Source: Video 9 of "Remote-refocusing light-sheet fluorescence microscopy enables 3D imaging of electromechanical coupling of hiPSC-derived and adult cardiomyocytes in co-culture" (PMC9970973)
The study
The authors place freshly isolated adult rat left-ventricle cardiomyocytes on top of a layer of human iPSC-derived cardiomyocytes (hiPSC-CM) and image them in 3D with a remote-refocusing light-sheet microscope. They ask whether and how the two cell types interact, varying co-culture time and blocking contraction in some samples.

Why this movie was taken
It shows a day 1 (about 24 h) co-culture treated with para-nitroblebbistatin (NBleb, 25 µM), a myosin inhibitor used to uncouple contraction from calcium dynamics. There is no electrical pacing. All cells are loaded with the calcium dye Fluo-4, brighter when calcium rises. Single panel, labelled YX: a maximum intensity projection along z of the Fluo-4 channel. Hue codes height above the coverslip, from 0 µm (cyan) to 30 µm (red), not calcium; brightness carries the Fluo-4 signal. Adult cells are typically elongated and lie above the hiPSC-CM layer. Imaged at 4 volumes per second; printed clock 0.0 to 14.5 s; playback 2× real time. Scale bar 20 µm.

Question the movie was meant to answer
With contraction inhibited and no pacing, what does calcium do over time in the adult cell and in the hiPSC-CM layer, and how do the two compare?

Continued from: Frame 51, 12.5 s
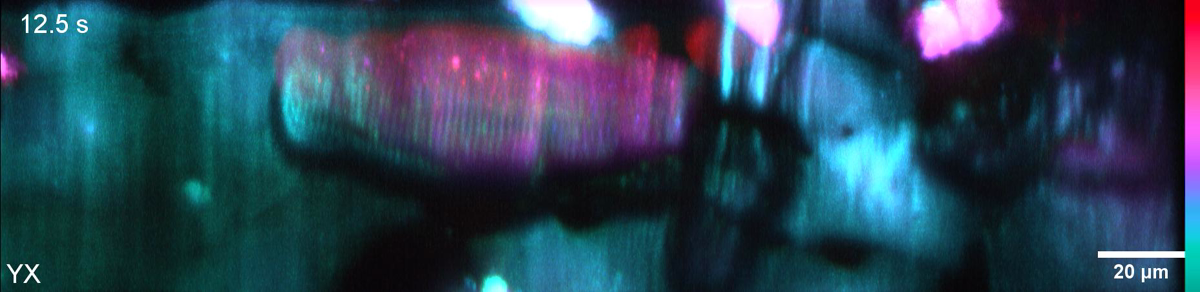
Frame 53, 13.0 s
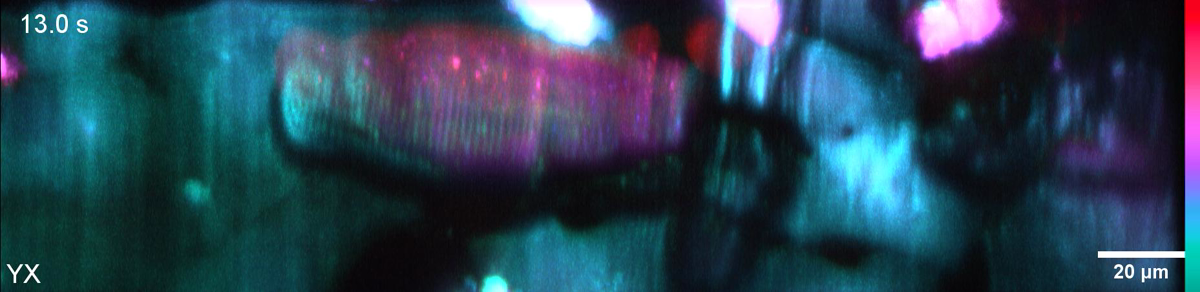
The adult myocyte has nearly returned to diastole after its third beat. Its diffuse Fluo-4 signal falls from about 19% to 7% above its pre-beat level along the whole length in two shrinking steps, as in the first two cycles. Calcium uptake and extrusion are probably coming back into balance with leak. No after-wave or local re-release follows, so three beats have not visibly overfilled the store. The puncta and mid-cell core persist, and the sarcomeres stay in register.

The hiPSC-CM beyond the adult's end is also falling, but about half of its rise remains, at roughly 5% above its pre-beat level. It completes a third cycle of starting with the adult and clearing more slowly. The large adult signal makes the layer look silent beside it, yet the layer has followed or led every beat. If the five-second rhythm holds, the next beat would fall near 17 s, after recording ends, so the evidence for regularity will probably rest on these two intervals.

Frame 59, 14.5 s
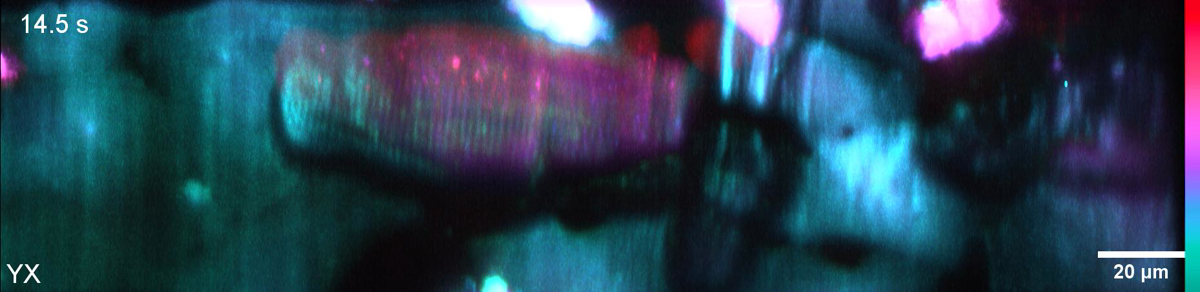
Both cell types end the recording in diastole. The adult myocyte's Fluo-4 settles a further 2–3% over these 1.5 s, with no jump, wave or after-release, and the striations, puncta and mid-cell core hold their places. The hiPSC-CM beyond the adult's end completes most of its slower decline. About 2.5 s after the third beat, this shared quiet fits a five-second rhythm but does not test it.

The movie closes with three large whole-cell transients in the adult and three small ones in the layer, each pair beginning in the same volume. Calcium release therefore continues in both with myosin blocked and without pacing, and the two are synchronised a day into co-culture. Electrical coupling through gap junctions is the simplest explanation, though no junction or current is seen here. The layer is a plausible pacemaker because hiPSC-CMs often fire spontaneously, but sampling at 0.25 s cannot order the cells. Since both keep step without visible shortening, mechanical pulling by contraction is not needed for the synchrony.

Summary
An adult ventricular myocyte couples electrical excitation to calcium release: L-type entry triggers ryanodine receptors along the T-tubules, then SERCA and sodium-calcium exchange clear the calcium. Nitroblebbistatin should block the final step, myosin-driven shortening. Here the adult and the hiPSC-CM layer rested, then fired together near 2.0, 7.0 and 12.0 s without pacing. Each adult transient filled the cell within about one 0.25 s volume, too fast for a typical calcium wave, so an action potential is the likely trigger. Its Fluo-4 rose by 50–60%, lost over 60% of that within half a second, and had about 15% left after one second (3.0, 8.0, 13.0 s). The layer's rises were small, about 8–10% in a cell beyond the adult's end and 2–8% elsewhere, but began in the same volume. That cell was still at or near its peak one volume later and recovered more slowly. No travelling wave or after-release appeared. Striations and cell ends held their positions, as expected with contraction blocked. Resting Fluo-4 crept up in both cell types, which could be calcium or dye drift.

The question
Yes, within limits. With contraction inhibited and no pacing, both cell types cycled calcium in synchrony three times, 5 s apart (peaks at 2.0, 7.0 and 12.0 s; rest at 0.0, 5.0 and 14.5 s). They differed in size and speed: large and brief in the adult, small and prolonged in the layer. Scattered light from the adult does not explain the clearest layer response, because that cell lies 80–100 µm away and stays up while the adult falls. The volume at 7.0 s is brighter everywhere, so its rises should not be compared in size with the others; single planes of the same recording show three similar adult beats. Synchrony without visible shortening argues against mechanical pulling as the required link and favours electrical coupling, but no current or junction is imaged. Which cell leads is unresolved at four volumes per second.

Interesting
First, the layer keeps time with the adult at every beat yet clears calcium more slowly. In single planes of the same recording, the adult's signal halves in about 0.4 s and the layer cell's in about 0.7–0.8 s after its peak. Slow kinetics are known in hiPSC-CMs (PMC5808345). Confidence is good for the timing, moderate for the rates. Faster imaging with voltage dye and gap-junction block would show who leads and how.

Second, high-lying material at the far upper edge brightened at all three beats and nearly faded within a volume, faster than the adult. It may be part of another adult cell sharing the rhythm. The repetition is sure, the identity is not; a wider field would test it.

Third, the adult's mid-cell band rises with each beat yet keeps a bright core at rest. In side view of the same recording it lies close to a notch in the cell's upper surface, so local thickness or a join between two end-to-end cells, plus trapped dye, may explain it. That explanation is tentative; membrane and mitochondrial markers could distinguish these.

